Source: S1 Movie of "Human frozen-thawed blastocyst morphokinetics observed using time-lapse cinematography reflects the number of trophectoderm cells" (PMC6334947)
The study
The authors thaw surplus human blastocysts donated by infertility patients (vitrified 5 or 6 days after fertilization), film them in culture, then fix and immunostain them to count inner cell mass and trophectoderm cells. They ask whether behaviour on film is related to these cell numbers.

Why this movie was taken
It is one of three representative time-lapse recordings. It shows a single thawed blastocyst in a time-lapse incubator (Primo Vision, 37 °C, 5% O2, 5% CO2); the medium was not replaced. The images are greyscale and unstained, in one panel, with the embryo in a round bright field surrounded by black. The paper describes the blastocyst as enclosed by the zona pellucida. Images were taken every 5 min for 22 h after thawing; the exact span of this file is not stated. No clock or scale bar is seen in the frames supplied.

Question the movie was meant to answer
How do the size, the shape and the relation to the zona pellucida of a thawed blastocyst behave over time in culture?

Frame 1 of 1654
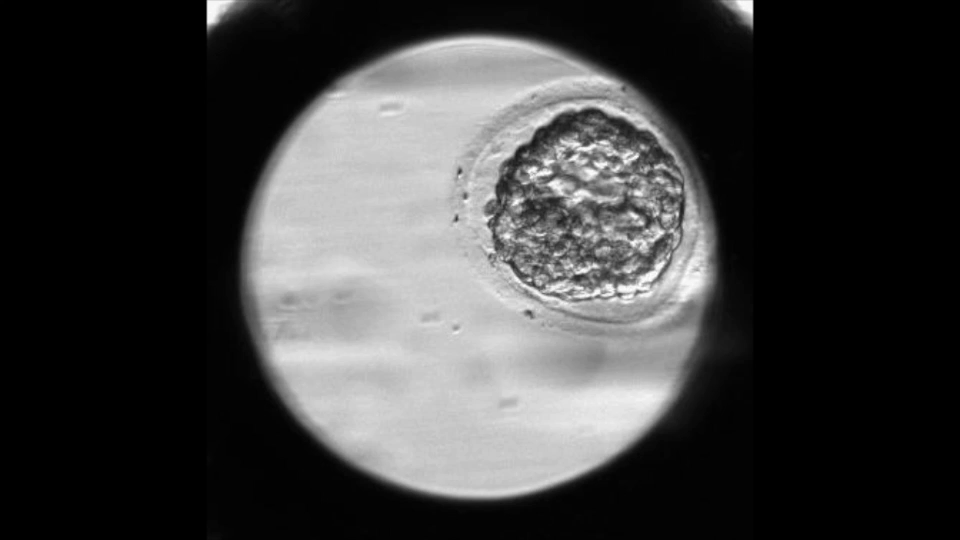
A human blastocyst is a fluid-filled ball of cells. Its outer epithelium, the trophectoderm, will contribute to the placenta, and the inner cell mass inside it will give rise to the embryo proper. From other work, Na+/K+-ATPase in the trophectoderm pumps sodium inward, water follows partly through aquaporins, and tight junctions keep the fluid in the blastocoel. The resulting pressure stretches the epithelium and pushes it against the zona pellucida, the glycoprotein shell the embryo must leave before implanting. Vitrification draws water out of cells and cavity, so culture after thawing tests whether the cells survived, can reseal and pump, and can press on or escape the zona.

At the start this blastocyst is shrunken: the cells form a compact, coarsely granular mass with a scalloped edge, as expected when trophectoderm cells are slack and rounded rather than stretched thin. No clear blastocoel is visible, and the inner cell mass cannot be told apart from the folded trophectoderm. A wide gap separates the mass from the thick zona, which still surrounds it with no obvious breach in this focal plane. One or two small rounded bodies at the mass's edge are probably blebs or excluded cells. A single frame cannot show whether pumping has begun.

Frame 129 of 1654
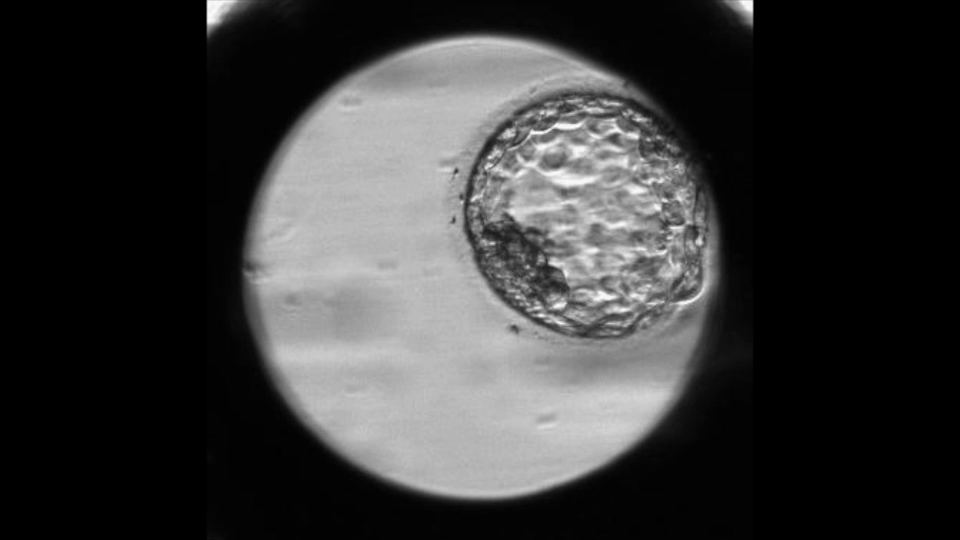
The blastocyst has resealed and is pumping again: fluid collects steadily in a reopened blastocoel, so enough trophectoderm cells survived thawing with working ion transport and tight junctions. The mass widens by roughly a quarter, about a doubling of volume if near-spherical. Cell rehydration may have added to the early swelling, but a growing clear cavity needs net transport into the interior.

As the cavity opens, the inner cell mass emerges as a dense clump against one wall, while the trophectoderm loses its scalloped edge and flattens into a smoother, cobbled sheet. The gap under the zona closes, and the small rounded bodies can no longer be told apart, probably pressed against it. The zona now looks thinner, and debris stuck to it has shifted slightly outward, which fits stretching under pressure.

Late in the interval, a smooth bulge appears away from the inner cell mass. It is probably trophectoderm pushing into a weak point or opening in the zona, though a breach is not yet clear.

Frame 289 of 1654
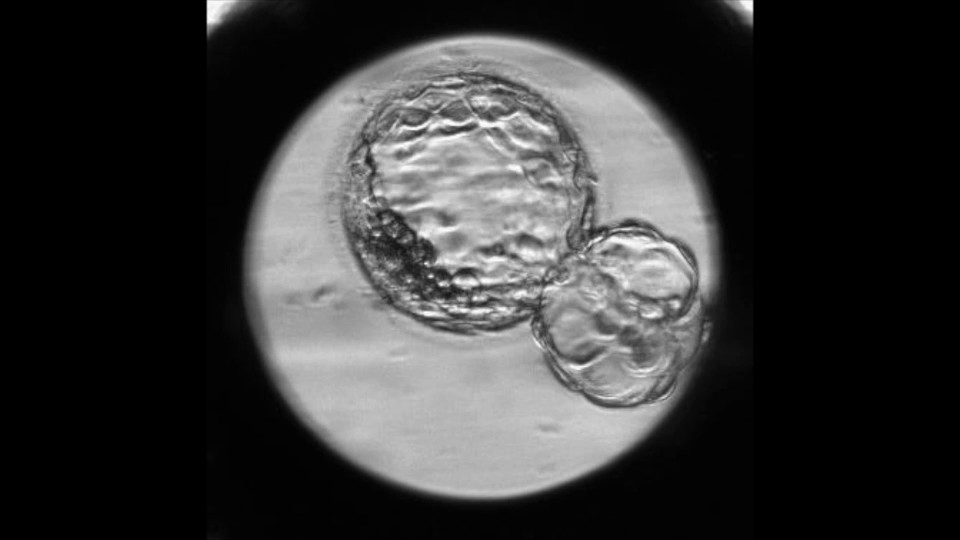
The blastocyst has begun hatching: the earlier bulge was trophectoderm emerging through a breach in the zona, and it now herniates as a fluid-filled vesicle joined to the embryo by a narrow neck. The vesicle appears quickly and then suffers a first small loss: it suddenly gives up roughly a tenth of its diameter and its rim buckles into domes, but it regains its size within about 20 min. A brief leak or contraction of a still-working epithelium fits this. It then enlarges to about two thirds the diameter of the body still inside. That body barely changes size, so continued pumping probably now feeds the unconfined outer part, as epithelium and fluid pass through the opening. Cells moving through the neck would do this even without much new fluid.

The tight waist suggests that the zona resists widening, whether the opening was made by the embryo or by laboratory treatment. The inner cell mass stays inside, away from the breach, and looks flatter and more beaded, though rotation could contribute. By the end the vesicle is creased into lobes, probably from local slackening, folding or contact with the well wall, against which its growth seems to push the embryo away.

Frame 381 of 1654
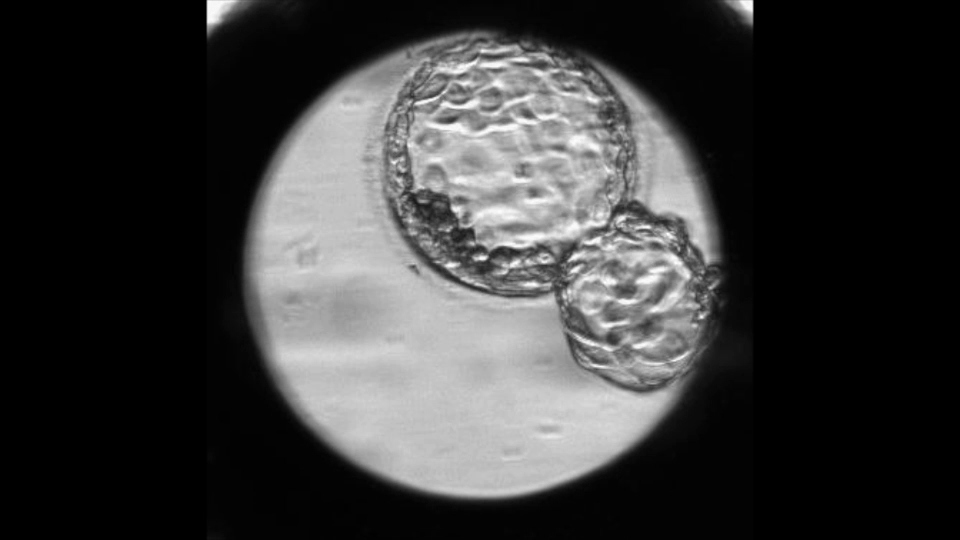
The blastocyst's escape stalls and then resumes: the herniated trophectoderm largely collapses and refills. It abruptly puckers into lobes, then, some 40 min later, drops again to a small, dense cluster about a third narrower than before, before rounding up to roughly its former width. The body inside the zona keeps nearly the same diameter, so this is not a general collapse of the blastocoel. Fluid slipping back through the neck cannot explain most of the loss: taking up that much would have widened the body by roughly 5-7%, yet it widens by 2% at most. This favours a leak to the medium, perhaps driven by contraction. Refilling shows that the sheet can still reseal and hold pumped fluid. In mouse blastocysts hatching in a similar figure-of-eight shape, the outer part also collapses often while the part inside the zona does not (PMC5383253).

The hernia's wall is now cobbled with more cell outlines, probably because more trophectoderm has passed through, although the embryo also rolled. The embryo shifts toward the well wall as the hernia shrinks and partly back as it refills, supporting the earlier idea that the hernia pushes against it. The neck stays tight, and the inner cell mass remains inside, its beaded edge extending toward the neck.

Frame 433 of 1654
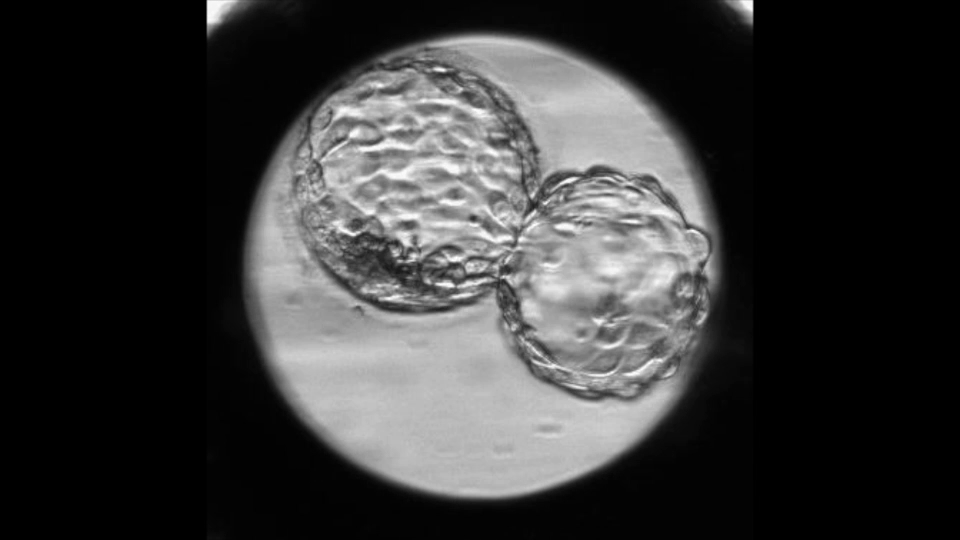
The blastocyst is hatching steadily again: the herniated trophectoderm expands by about a third in diameter, roughly doubling its volume, to nearly the width of the body still inside the zona. That body shrinks only slightly, too little to supply this gain if both parts are near-spherical. This favours net pumping into a connected cavity, with the unconfined part taking most of the fluid, over simple transfer through the neck.

The hernia opens into a clear central cavity, but cells still bulge along its rim, so its wall is not yet stretched smooth. Inside the zona, trophectoderm folds increasingly converge on the neck, which suggests that the sheet is being drawn toward the breach, though slackening or rolling could contribute. The neck barely widens, so the zona still constricts the embryo. The inner cell mass remains inside, with large rounded cells between it and the neck; their lineage is unclear without staining. The growing hernia probably levers the zona-enclosed body away from the nearby well wall.

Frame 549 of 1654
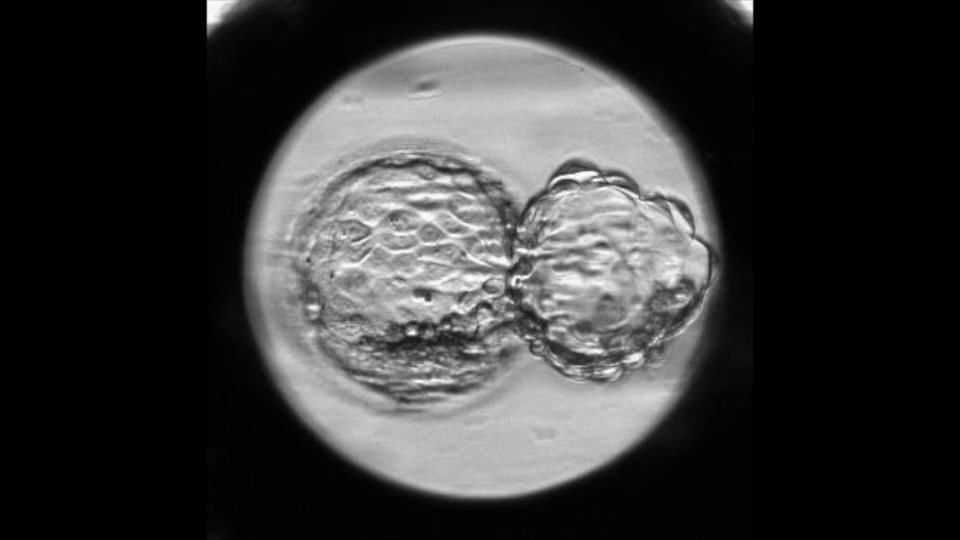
The herniated trophectoderm keeps filling and then abruptly partly collapses, a third cycle of slow expansion and fast loss. At first its wall smooths and thins around a clear cavity as the hernia gains about a tenth in diameter, consistent with continued pumping. Late in the interval it loses roughly 14% of its diameter, more than a third of its volume, within about 5 min, and so ends smaller than it began. Its cells bulge outward as domes, as expected when a stretched epithelium slackens. The speed favours a brief leak through cell junctions or active contraction over a gradual failure of pumping. Some fluid may also have moved back through the neck, but the body's defocus before the collapse makes this hard to judge.

The hernia's far end stays drawn toward the well wall, so contact there probably limits its shape. The zona-enclosed body pivots beside it and tilts, so cells reappearing near the neck need not have moved through it. The neck remains tight and the inner cell mass is still inside, so hatching has not advanced decisively.

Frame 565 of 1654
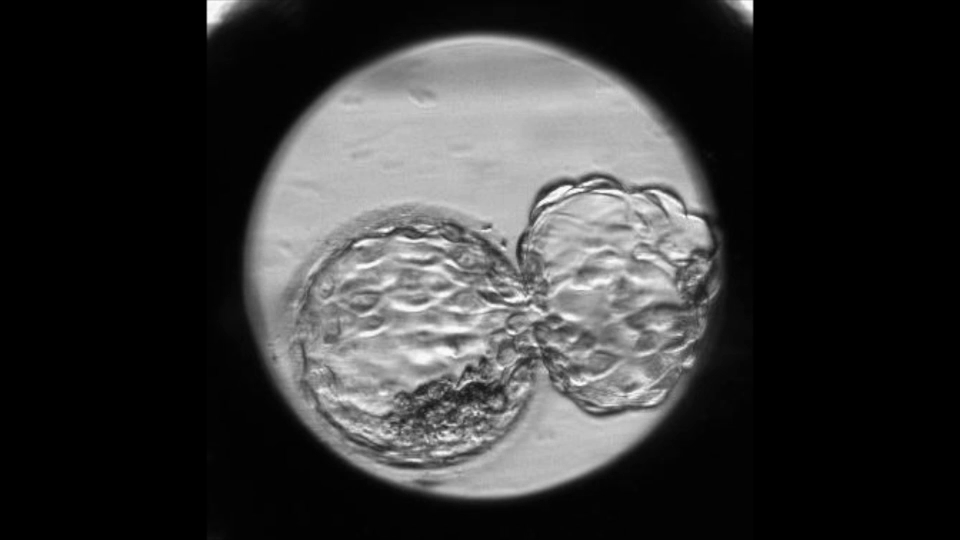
The herniated trophectoderm starts to refill after its partial collapse, regaining roughly 5-10% in its long dimension over this short interval. That argues against a lasting tear and fits a brief leak or contraction followed by renewed pumping. Recovery is incomplete: cells along the free rim still bulge as domes, so the sheet has not regained the tension that had smoothed it. Tilting and refocusing may account for part of the apparent gain.

The zona-enclosed body keeps about the same diameter, then swings abruptly around the neck late in the interval while the hernia's far end stays against the well wall. The hernia probably acts as a wedge, its slow swelling storing force until the body slips. The inner cell mass turns with the body, so its changed position is not migration.

Trophectoderm cells beside the neck look elongated and point into it, consistent with pull toward the breach, but the neck stays tight and the inner cell mass remains inside.

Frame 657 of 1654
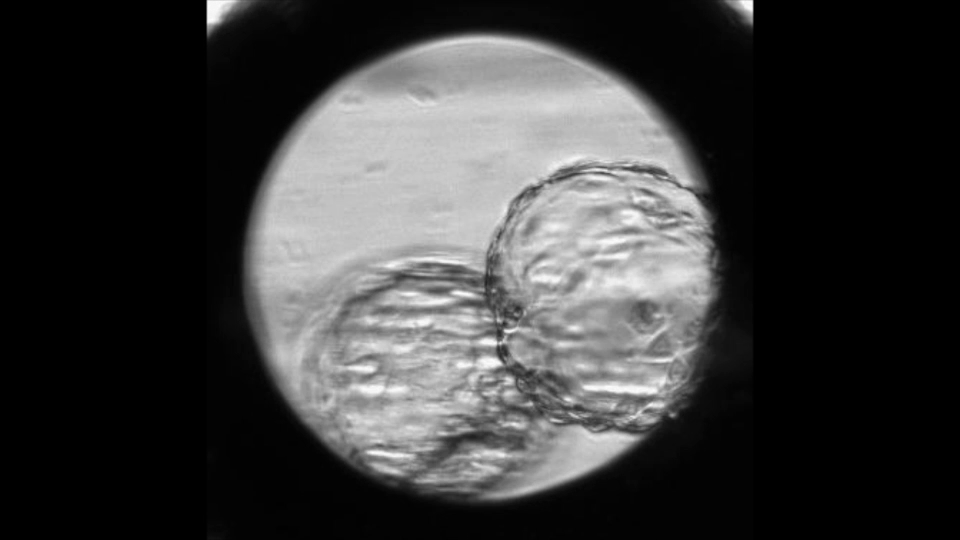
The herniated trophectoderm completes its recovery and grows past its size before the collapse, gaining roughly 15% in average diameter, or about half again in volume, without another visible loss. Its domed cells flatten into a smoother, thinner rim around a clear cavity, so the epithelium is again under tension. This strengthens the earlier reading of a brief leak or contraction rather than lasting damage. The zona-enclosed body does not visibly shrink to match, although its blurred, partly hidden edge limits the comparison; continued pumping into a probably connected cavity remains the best explanation.

Early in the interval the body tilts out of focus, and the hernia then increasingly overlaps it. The two parts together are now about as long as the well is wide, so the swelling hernia has probably pushed the body to a different height. This overlap hides the neck, and the continuous rim across it does not show that the hernia has separated. The blurred inner cell mass still lies inside the zona, so the embryo expands without clear further escape.

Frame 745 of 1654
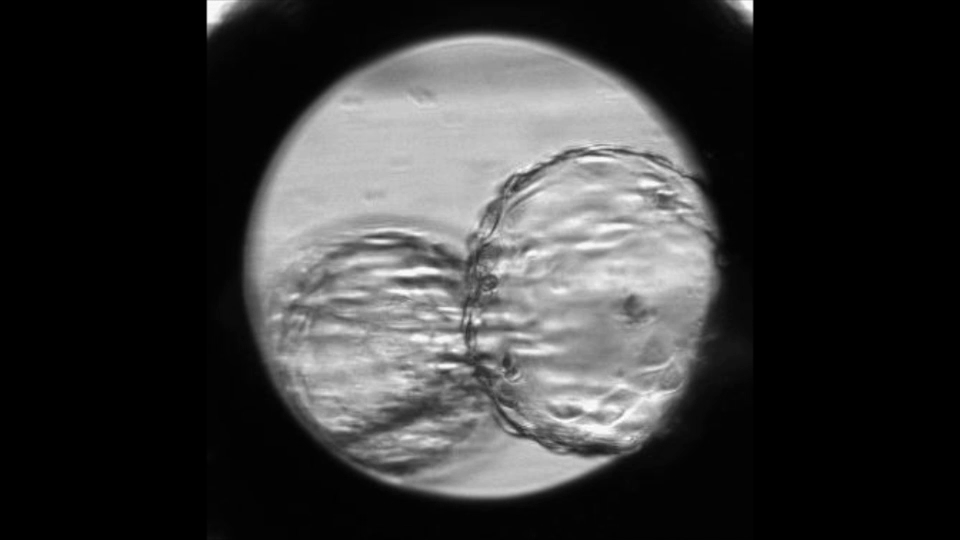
The herniated trophectoderm keeps filling steadily, with no further collapse. It gains roughly 10-15% in diameter, perhaps 40% in volume, so its junctions are holding pressure and pumping continues. Its outer rim thins, and polygonal cell outlines stand out on the far wall, as expected when flat epithelial cells are stretched. A few dark, granular cells or cell clusters stay rounded on the inner side of the rim; they may be less stretched or damaged cells, but their identity is unclear.

The hernia is now wider than the zona-enclosed body. Wedged against the well wall, it lengthens along that wall and pushes the body steadily toward the opposite side, while its rim flattens where the two parts meet. The body remains too blurred and cut off to show whether it gives up fluid or cells. An oblique dark band inside it may be the inner cell mass or folded trophectoderm. The neck is still hidden, so this is expansion outside the zona rather than proven further escape.

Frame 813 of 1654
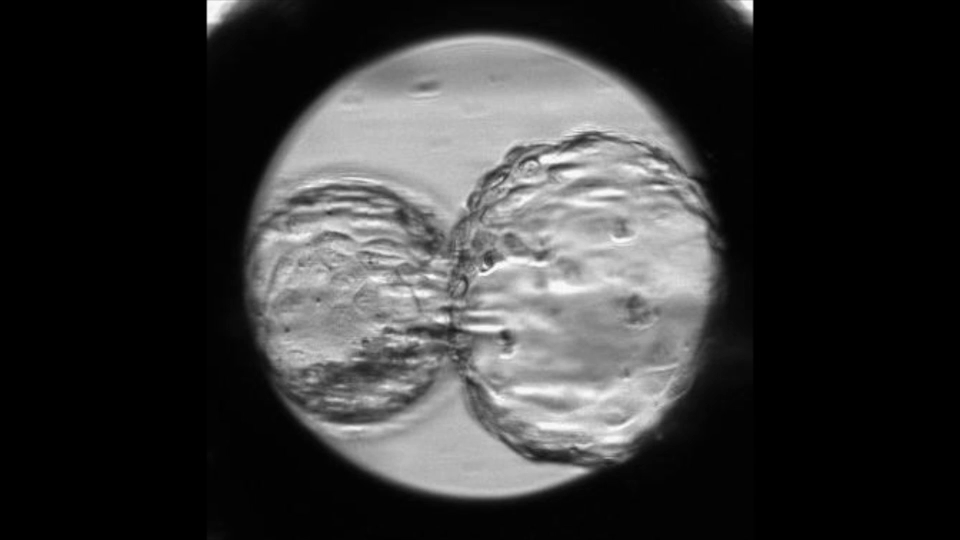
The herniated trophectoderm keeps inflating without another collapse, gaining roughly 5-10% in diameter, or about a quarter in volume, so its junctions still hold and pumping probably continues. As the hernia pushes along the well wall, the zona-enclosed body slides and pivots back toward focus.

The body's oblique dark band resolves into a dense, granular clump against the zona-side wall. This favours the inner cell mass over folded trophectoderm; it still lies inside, with its edge reaching toward the neck. Thin polygonal trophectoderm cells span the body beside it, so that part also stays fluid-filled rather than emptying into the hernia.

Partway through, rounded, granular cells appear fairly quickly along the hernia's rim above the neck, making it thicker and bumpier although the hernia is larger. They may be less stretched trophectoderm drawn through the breach, but a nearby dark cell also shifts, so local rolling could have exposed them. Dark strands converge where the parts meet, suggesting they remain joined; overlap prevents judging whether the neck has widened.

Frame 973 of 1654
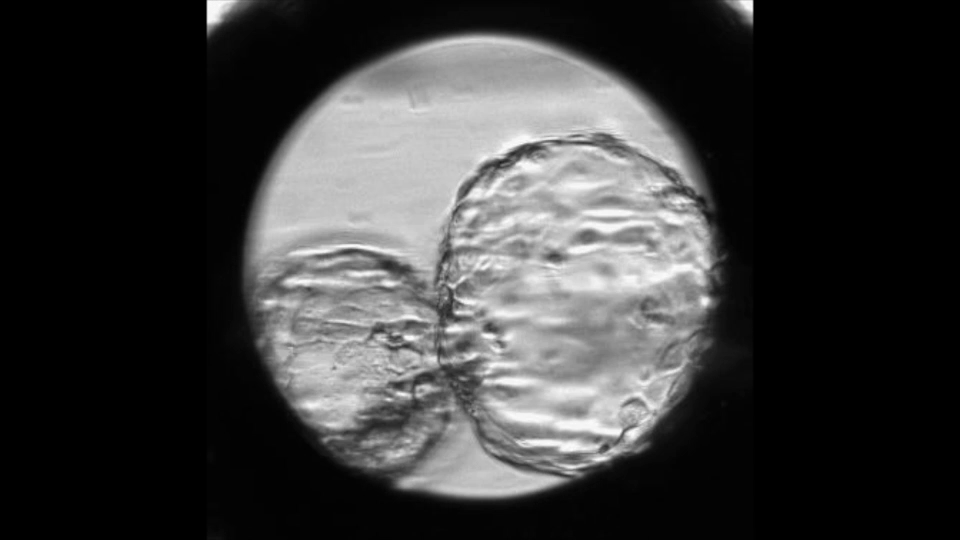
The herniated trophectoderm goes through a fourth, milder cycle of loss and refilling. It first sheds about a tenth of its diameter, roughly a quarter of its volume, then regains this and ends slightly larger than before. With both parts near focus during the loss, the zona-enclosed body barely widens, although it would need to swell noticeably to take in that much fluid. This favours a leak to the outside, perhaps driven by contraction, over backflow. Recovery shows that the epithelium resealed and kept pumping. The bumpy rim above the neck flattens as the hernia refills, so those cells were probably slack trophectoderm.

The shrinking hernia uncovers the neck, a waist about two fifths of the body's width, with files of rounded cells converging on it. It looks slightly wider than when last clear, so the zona opening may be yielding slowly. The granular inner cell mass reaches its edge. As the hernia swells, it pushes the body along the well wall and partly out of view. A dark patch then lies just beyond the junction, but overlap prevents saying whether the inner cell mass has entered the hernia.

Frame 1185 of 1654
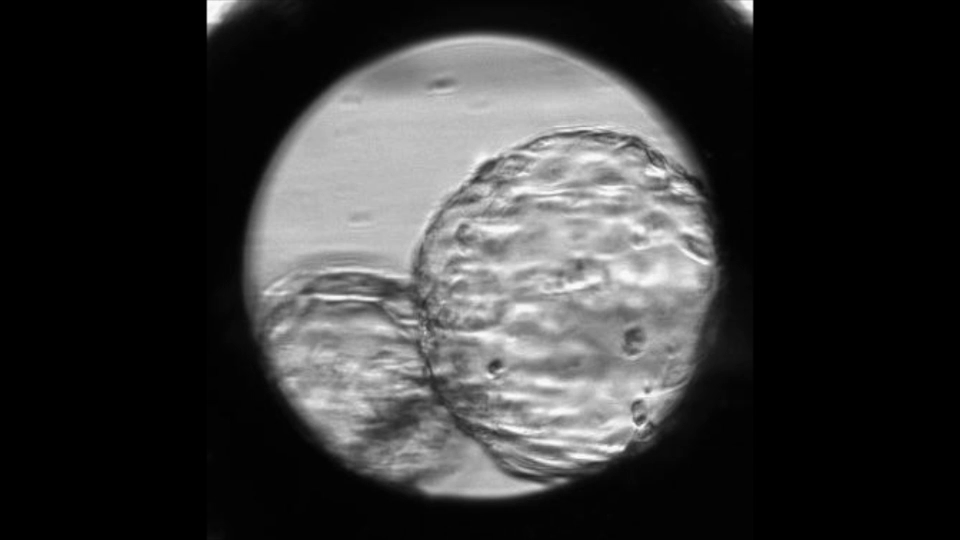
The herniated trophectoderm goes through a fifth and mildest cycle. It widens slightly at first, then loses about 5% of its diameter, and refills to end a few percent larger on average than at the start. As it shrinks, its free rim becomes thick and bumpy with domed cells, then smooths and thins again, so the epithelium slackens and regains tension. The small, reversible loss fits a brief leak or contraction, with junctions and pumping still working.

The zona-enclosed body rides up as the hernia shrinks and is pushed back down as it swells, supporting the wedge idea. Late on, a second contour separates from the body's outer edge near the neck. This may be trophectoderm peeling off the zona as cells or fluid move outward, but tilt could also reveal it.

The dark inner cell mass still appears mainly inside the zona, pointing at the neck. The dark patch beyond the junction persists without clearly growing, so its passage remains unproven. Compact dark bodies on the hernia are now sharper, possibly rounded or dying cells.

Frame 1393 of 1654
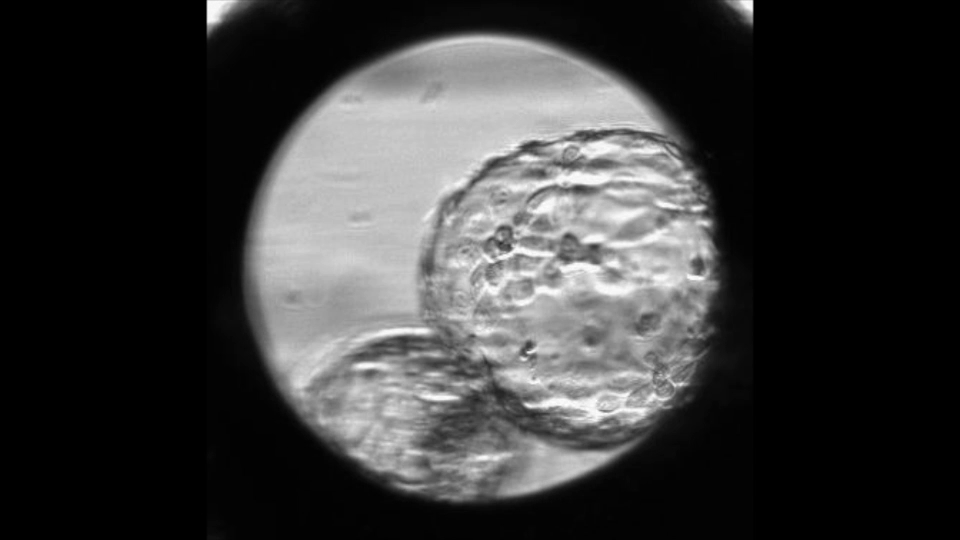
The herniated trophectoderm enters a sixth cycle of slow filling and fast loss, with a larger drop than in the last few. It first gains roughly 5-10% in diameter, then abruptly, within about 15 min, loses 12-14%, or roughly a third of its volume. The speed again favours leakage, contraction or both, but the cut-off zona-enclosed body cannot be measured well enough to exclude backflow. The hernia's rim buckles at the loss, then becomes smoother with almost no size gain; the sheet may be regaining tension, but refilling is not yet evident.

As the hernia swells, it pushes the body aside; after the loss, the body moves into the vacated space, as the wedge idea predicts. The inner cell mass still appears inside the zona, against the neck. The dark patch beyond the junction fades, making it more likely overlapping or folded trophectoderm than escaped inner cell mass.

Elongated cells and thin strands become visible on the hernia's wall, then appear rounder and more clustered after the loss, probably as stretch relaxes, though refocusing contributes.

